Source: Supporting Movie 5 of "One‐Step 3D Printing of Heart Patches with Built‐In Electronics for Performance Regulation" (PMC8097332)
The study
The authors 3D print cardiac patches from three bioinks: cardiac cells in a hydrogel made from decellularized pig omentum, a conducting paste of graphite flakes in PDMS (a silicone), and a dielectric PDMS ink that insulates the electrodes. They test the electronics and the tissue.

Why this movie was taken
It is part of the description of the printed cell-containing tissue. The text cites Movies 5 to 7 for patches printed with cardiomyocytes derived from induced pluripotent stem cells; the file number would instead fit Movie 10, a patch of neonatal rat ventricular cells cultured for 7 days. So the cell type and age are unsure. The frames are a single grayscale panel that looks like transmitted light, with no visible fluorescent marker. The black area at the left is not identified by a label. There is a scale bar without a printed length and no clock; the frame interval is not stated, nor is any electrical stimulation for this file.

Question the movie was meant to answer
Does the printed tissue show any movement, and if so, where and with what timing?

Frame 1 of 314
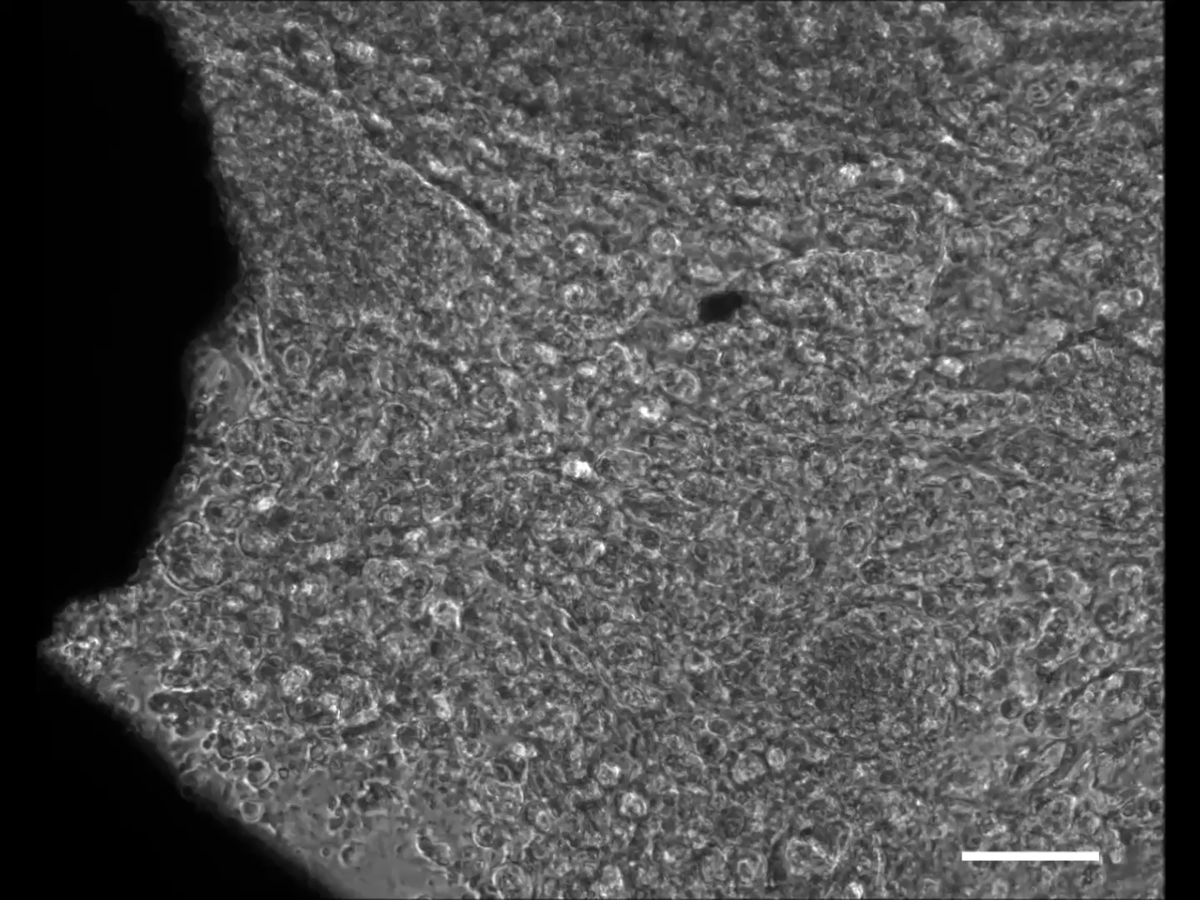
This is a printed cardiac tissue: heart muscle cells, either iPSC-derived or neonatal rat, held in a collagen-rich hydrogel made from decellularized omentum. In cardiomyocytes generally, an action potential opens L-type calcium channels, the entering calcium triggers release from the sarcoplasmic reticulum, and sarcomeres shorten until calcium is pumped away. Both candidate cell types can fire spontaneously. Where gap junctions join neighbours, the impulse spreads and many cells pull on the shared matrix together; poorly joined cells would twitch separately. The movie therefore asks whether the tissue moves, where, and whether its regions move in step.

The cells are already packed into a nearly continuous sheet. Many still look rounded, while toward the side away from the black region the texture forms roughly parallel streaks, suggesting that cells or matrix fibres have elongated and aligned there. Between the black region and a diagonal tissue edge lies a wedge of finer-grained, denser tissue. At the lower margin smoother, probably cell-poor gel holds scattered round cells, which would have fewer partners to pull with. The black region blocks light, as printed graphite–PDMS electrode would, whereas clear medium should transmit it; it carries no label, so this stays a guess. The small opaque body within the tissue might be a graphite fragment.

Unlabelled contrast shows neither calcium nor voltage, and one frame cannot distinguish rest from contraction.

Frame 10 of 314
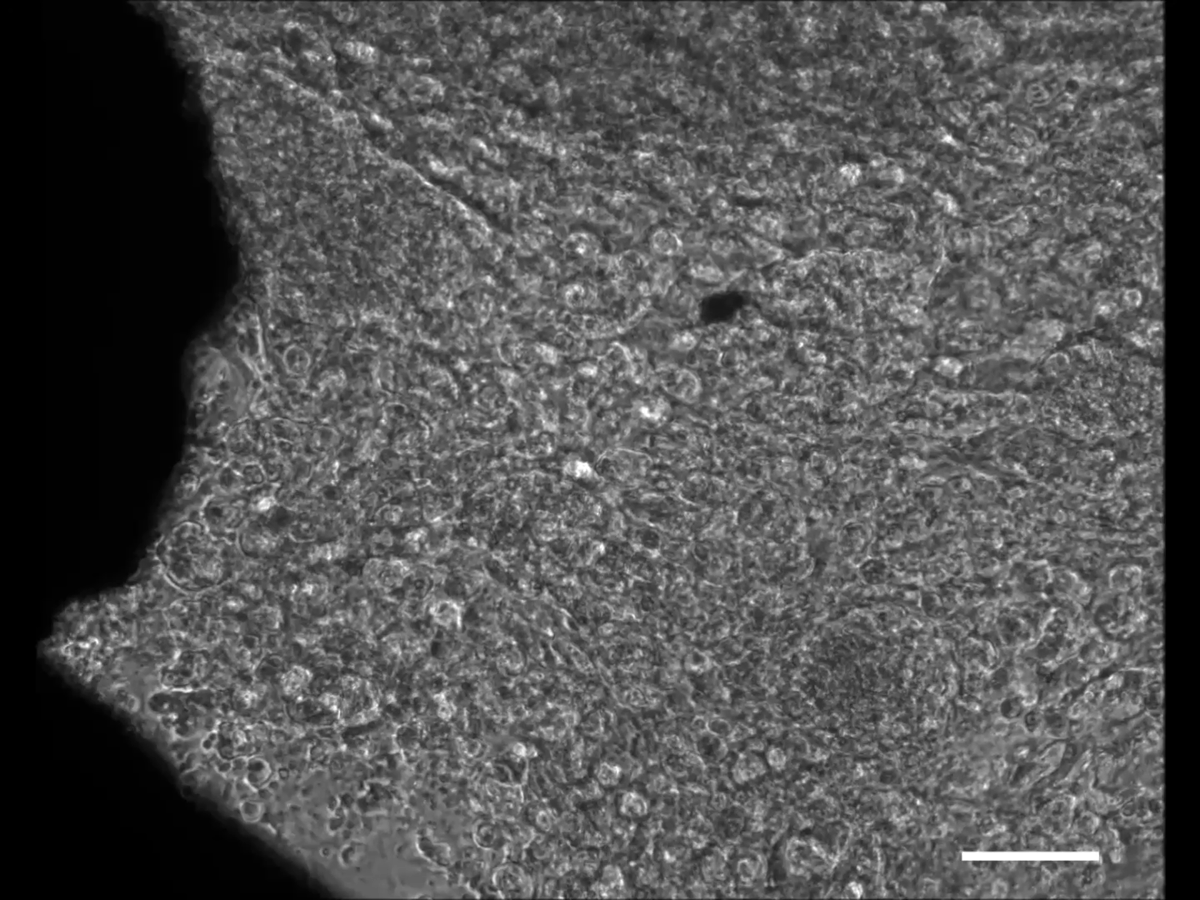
The tissue is contracting as the movie opens, and it reaches the height of that contraction here. The tissue just beyond the opaque body, on the side away from the black region, keeps shrinking, losing about another 1.6% of its area since the first frame. The opaque body and the central cells are drawn toward it, by about a twentieth of a cell's width up to frame 8, and have begun to slip back by frame 10. Cells along the black region's border move even less, so this is local strain and not drift of the whole patch.

Local shrinkage marks the pulling cells better than displacement does: cardiomyocytes beyond the opaque body are probably shortening, and the opaque body, if it is graphite, is carried passively by the gel. The slowing and slight reversal suggest that force has peaked. The start of this contraction was not recorded, and nothing yet shows rhythm or coupling between regions.

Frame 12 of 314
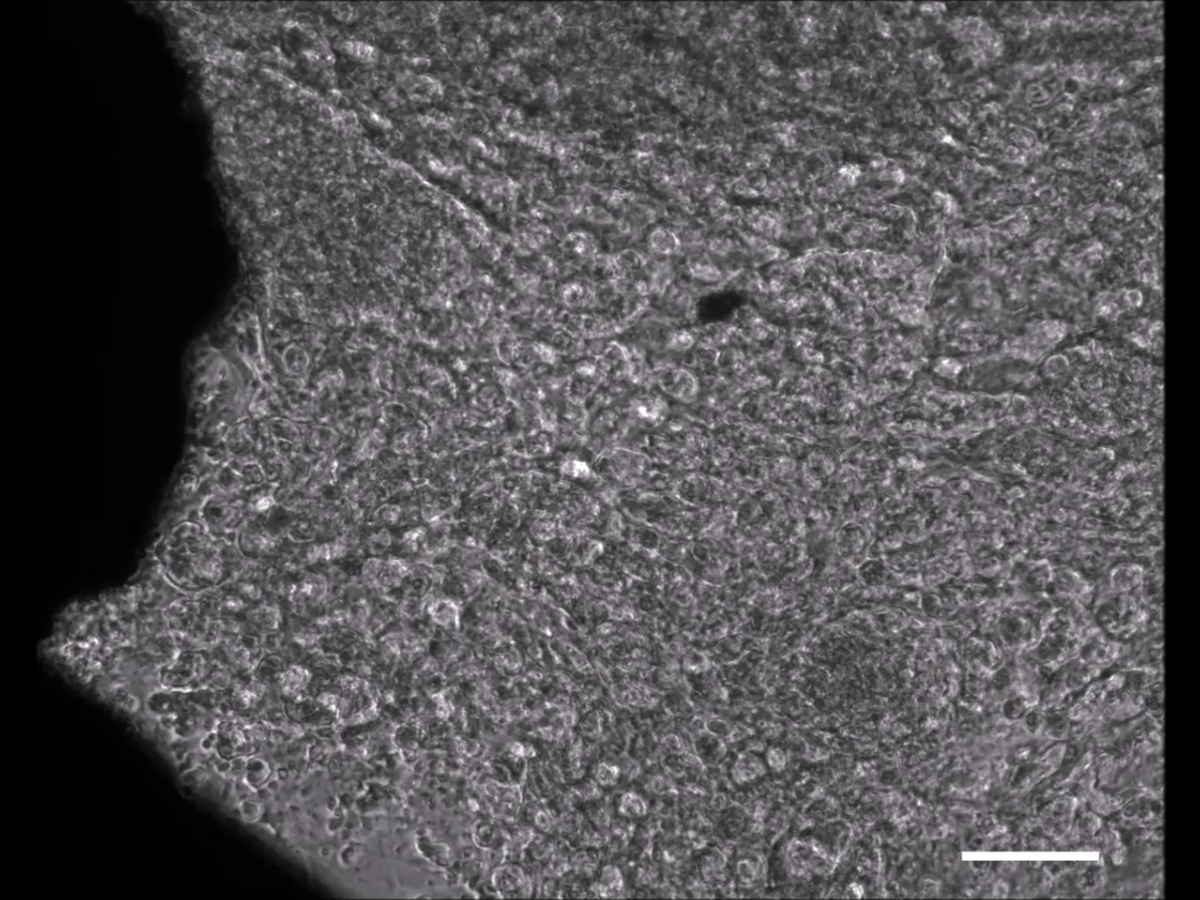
The tissue is relaxing from its opening contraction. The area just beyond the opaque body, which had shrunk, re-expands by about 2% within two frames, and the centre slides back toward the black region. The opaque body moves about a tenth of a cell's width, the brightest rounded cell slightly less, and cells on the black region's lower border less than half as far. A drifting patch would carry everything equally, so this is local strain.

Because the tissue that shortened before is the one lengthening now, the simplest cause is that its cardiomyocytes are releasing tension and stretched gel is pulling the centre back. The finer-grained wedge beside the black region narrows by only about half a percent, as expected if it was stretched and is now returning. Neighbours move together, as expected in a shared matrix even without electrical coupling. No rhythm is established yet.

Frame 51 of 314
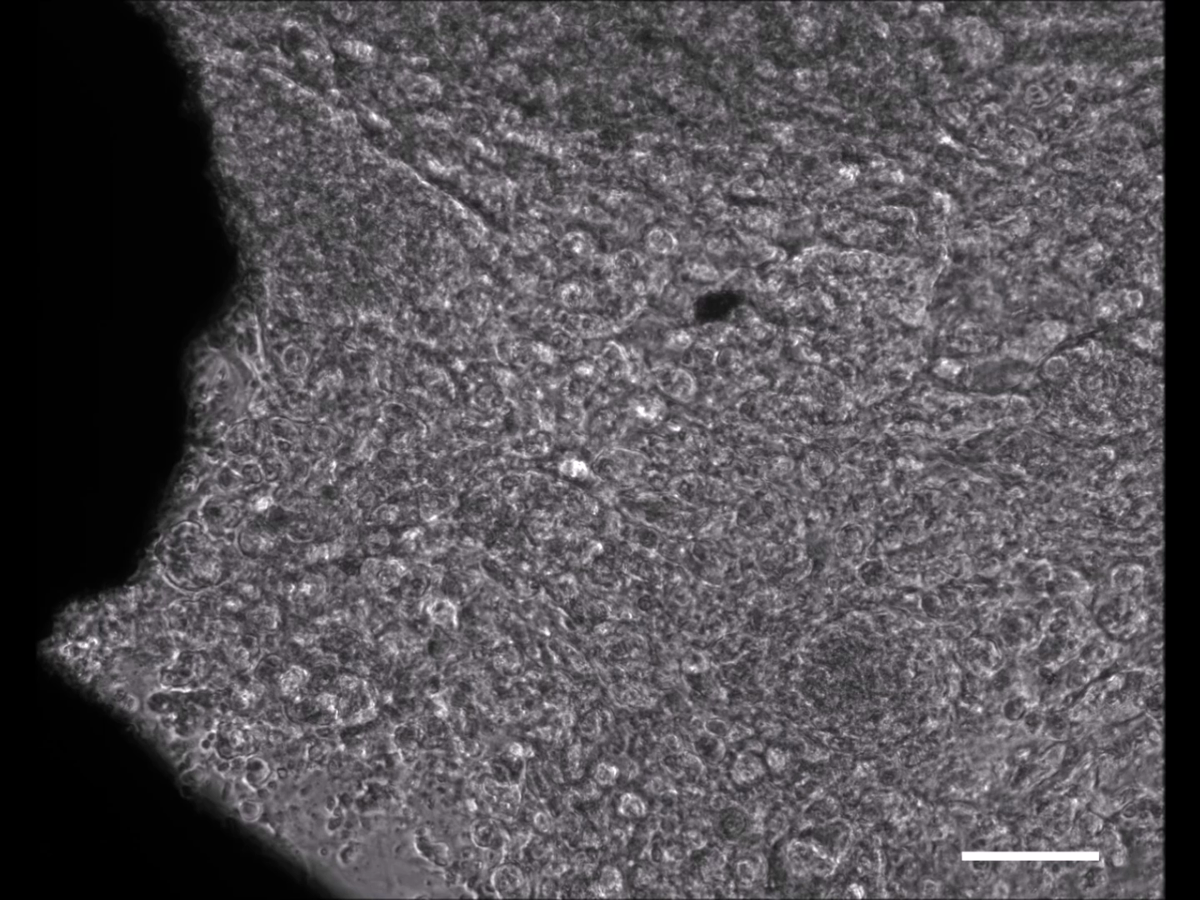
The tissue finishes relaxing and rests. The centre completes most of its shift toward the black region by about frame 15, then creeps a very small distance further until about frame 30 and stays still. The opaque body, the brightest rounded cell and their neighbours move less than a tenth of a cell's width in all, and cells just beyond the opaque body move with them, while border cells move least. The area beyond the opaque body re-expands by a further 2% and then holds its size.

This quick return followed by a long hold identifies the resting state: cardiomyocytes beyond the opaque body have let go, and the elastic gel has pulled the centre back. In beating cardiomyocytes, rest generally follows once calcium is cleared and cross-bridges detach. The slow creep is probably viscous settling of the gel. No part of the sheet shrinks after the return, so neither site of tissue is holding tension and no second beat appears. Without a known frame interval no rate can be given.

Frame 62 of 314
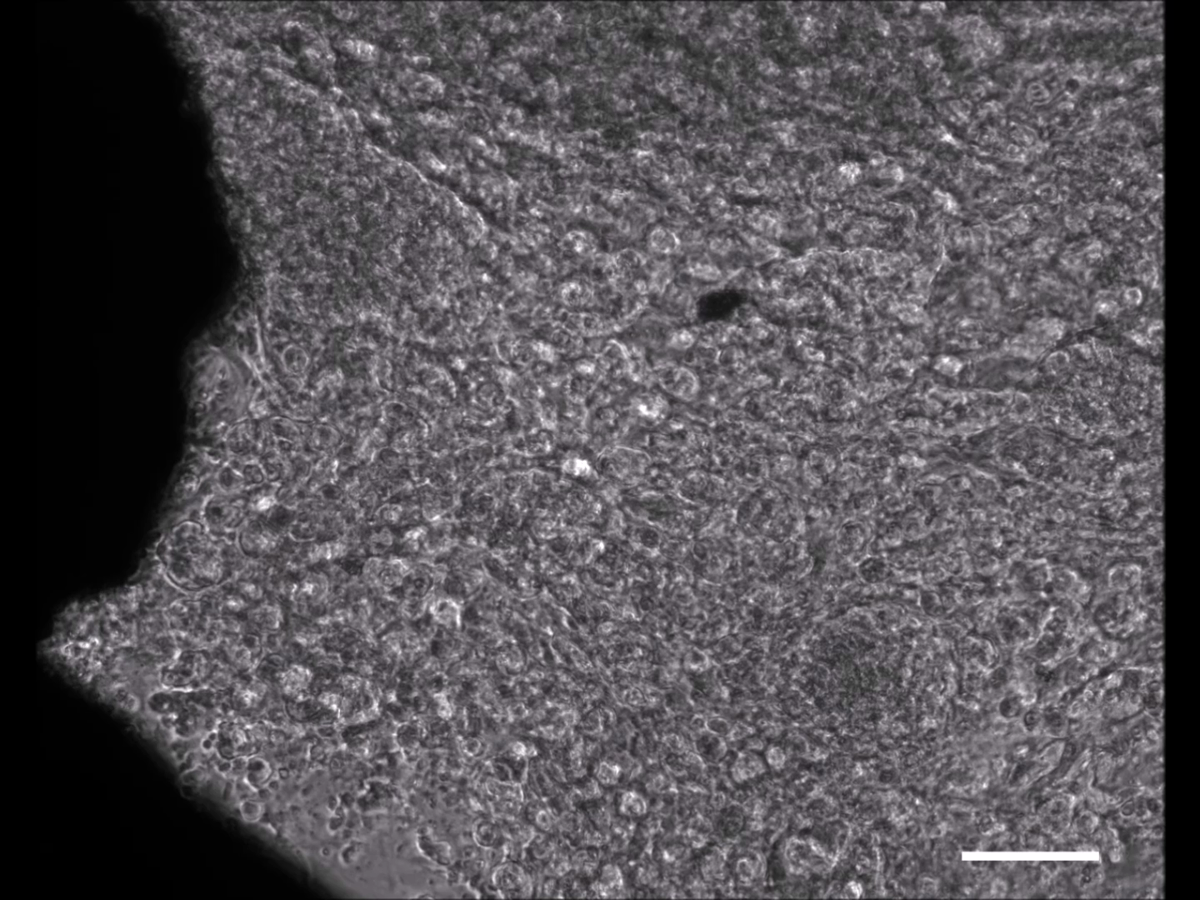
The tissue begins a second beat, in which two regions start to contract one after the other. At about frame 53 the tissue just beyond the opaque body and the far lower tissue start to shrink, and by frame 59 the central cells have been pulled away from the black region by roughly an eighth of a cell's width. The finer-grained wedge between the black region and the diagonal tissue edge is stretched by about 0.7% meanwhile. From about frame 60 that wedge shrinks instead, passing its resting area by frame 62, and the centre turns sideways toward the diagonal edge.

The first pull matches the contraction that opened the movie. The wedge probably holds its own cardiomyocytes, because passive gel would stay stretched while the tissue beyond the opaque body is still shortening. It starts about seven frames late, which could mean slow conduction, triggering by stretch, or a separate pacemaker; no calcium or voltage is measured to choose between them.

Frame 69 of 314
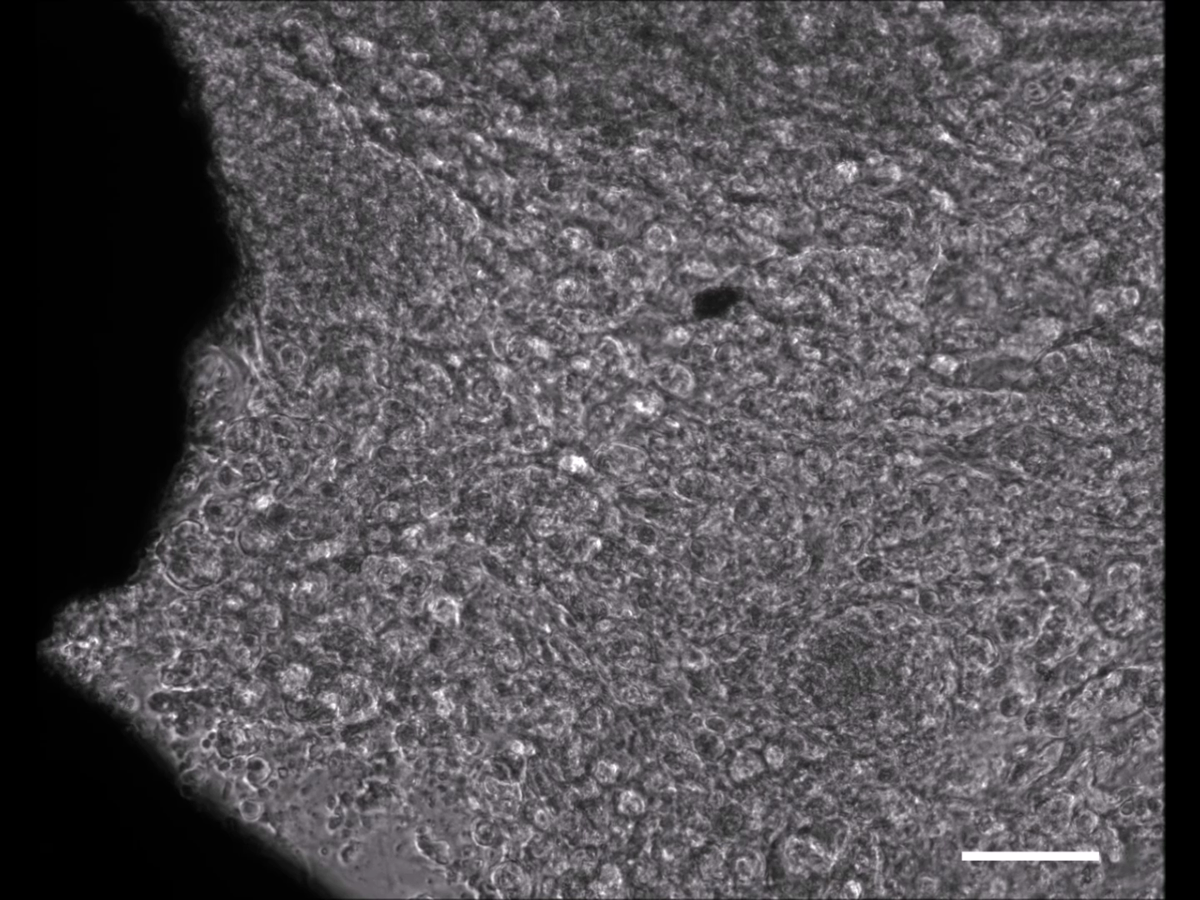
The second contraction site takes over the motion. The wedge beside the black region goes on shrinking, from about 1% to 3% below its resting area, while the tissue just beyond the opaque body stays fully contracted until about frame 68. The opaque body, the brightest rounded cell and their neighbours are therefore dragged steadily toward the wedge by roughly a sixth of a cell's width, both toward the black region and sideways. The diagonal tissue edge moves further still and loses continuity, so the wedge probably also thickens, tilts or folds there. Cells on the upper border move about half as far as the centre.

This is not simple relaxation: the tissue that pulled first is still short while the centre is drawn away from it, so the tissue between the two sites is being stretched. Cardiomyocytes in the wedge are probably developing force of their own. The far lower tissue has begun to lengthen, so the first site is starting to let go in parts.

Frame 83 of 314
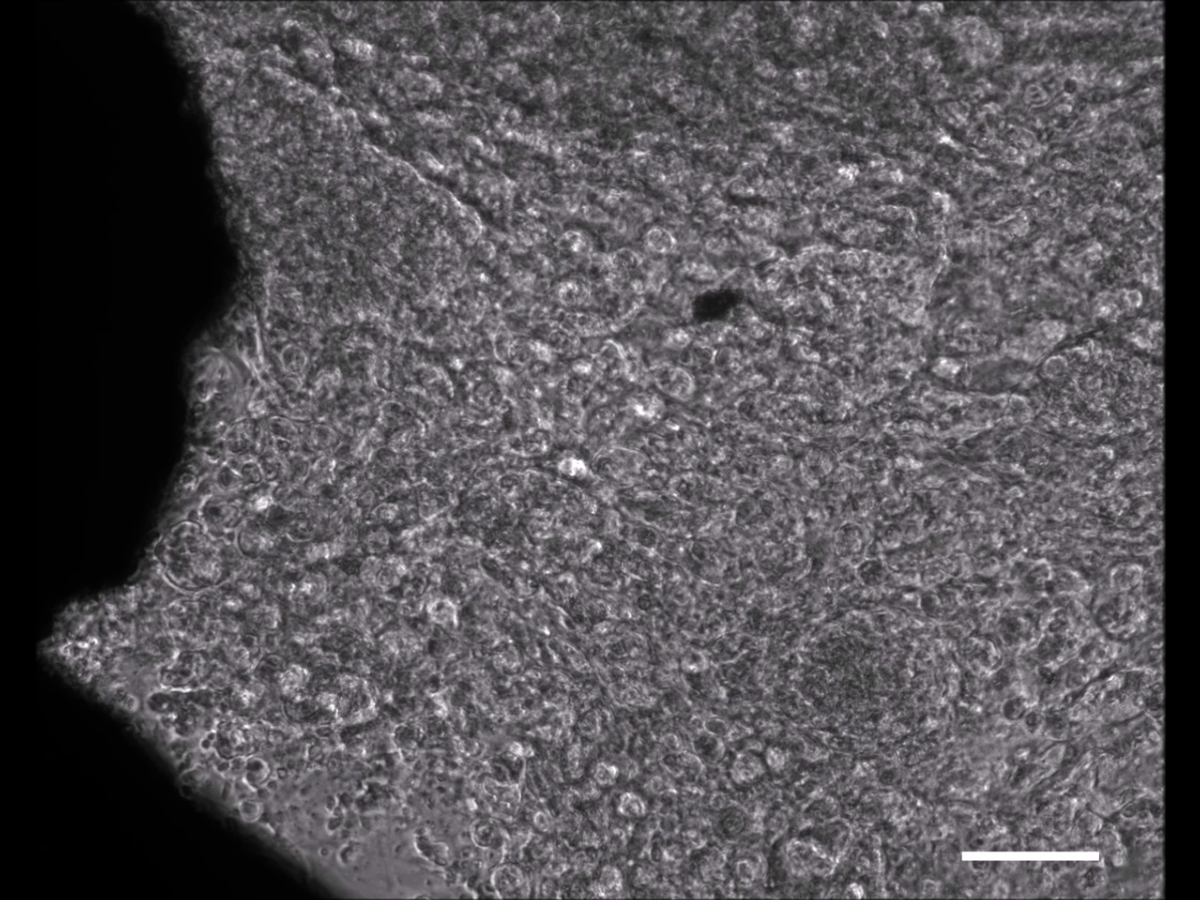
The first site relaxes, the wedge reaches the peak of its contraction, and then the wedge relaxes in turn. The tissue beyond the opaque body recovers almost all of its area between about frames 69 and 75. The centre, no longer held back, is drawn on toward the wedge until frames 75–77, when the wedge is about 4% smaller than at rest and the opaque body lies roughly a fifth of a cell's width past its resting position. From about frame 79 the wedge re-expands, and by frame 83 the centre has returned by roughly a sixth of a cell's width, outward and toward the lower tissue. The diagonal tissue edge regains its sharpness at the same time.

The overshoot past rest shows that the inward move is more than recoil: a second group of cardiomyocytes, beside the black region, probably pulled the centre there. The return is the release of that pull. Changes in edge sharpness suggest that depth or tilt changes too, so in-plane motion understates the contraction.

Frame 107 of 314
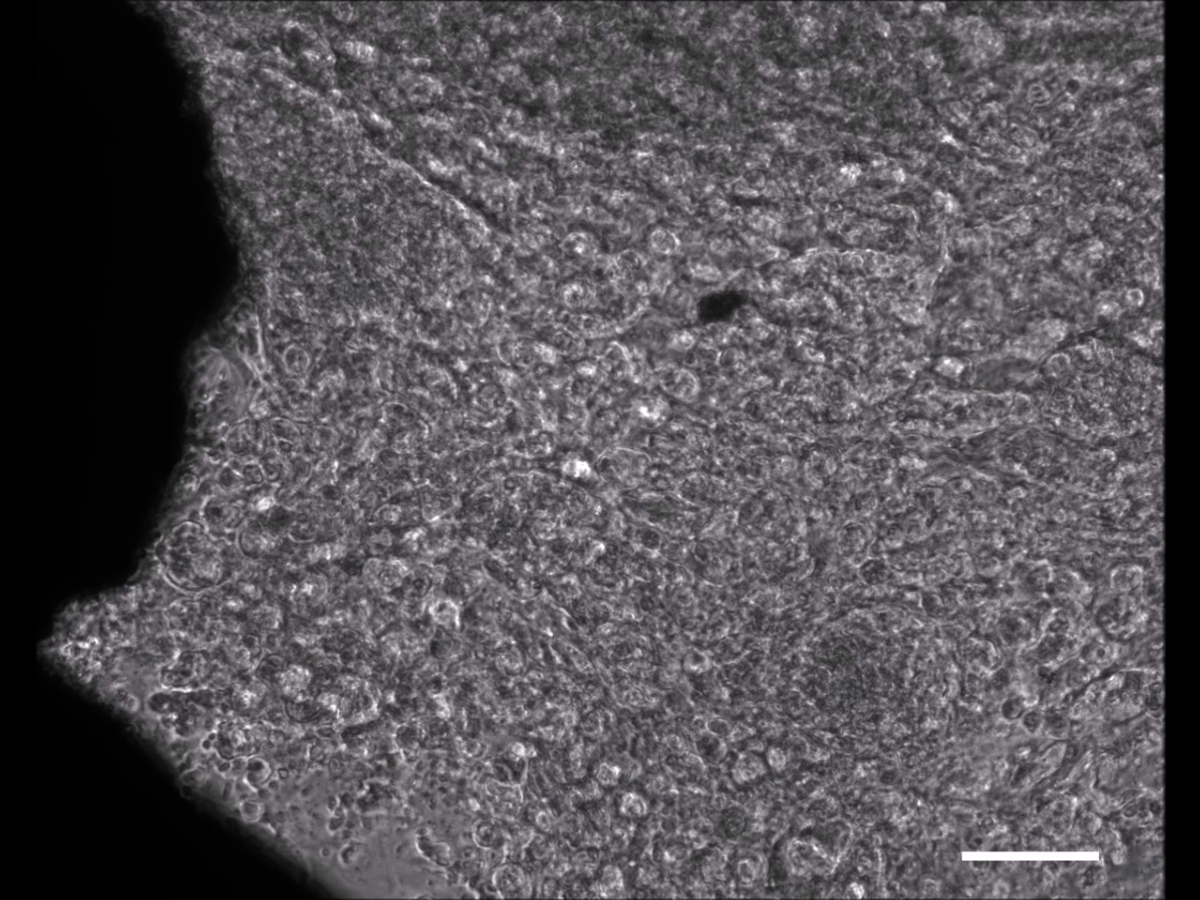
The tissue completes its second beat, rests, then begins a third. The wedge finishes re-expanding and the central cells settle by about frame 88, close to the position they held before the second beat, so this is their resting state. They stay still until about frame 102. Then the tissue beyond the opaque body and the far lower tissue shrink again, by about 1.7% within five frames, and the opaque body, the brightest rounded cells and their neighbours are pulled away from the black region by roughly a ninth of a cell's width. Cells on the lower border follow by less than half of that, and the wedge is passively stretched by about half a percent.

A sudden start from rest suits cardiomyocytes of this first site activating together. The starts of the second and third beats fall about 50 frames apart, which points to repeated beating, spontaneous or paced. The wedge has not contracted so far in this beat.

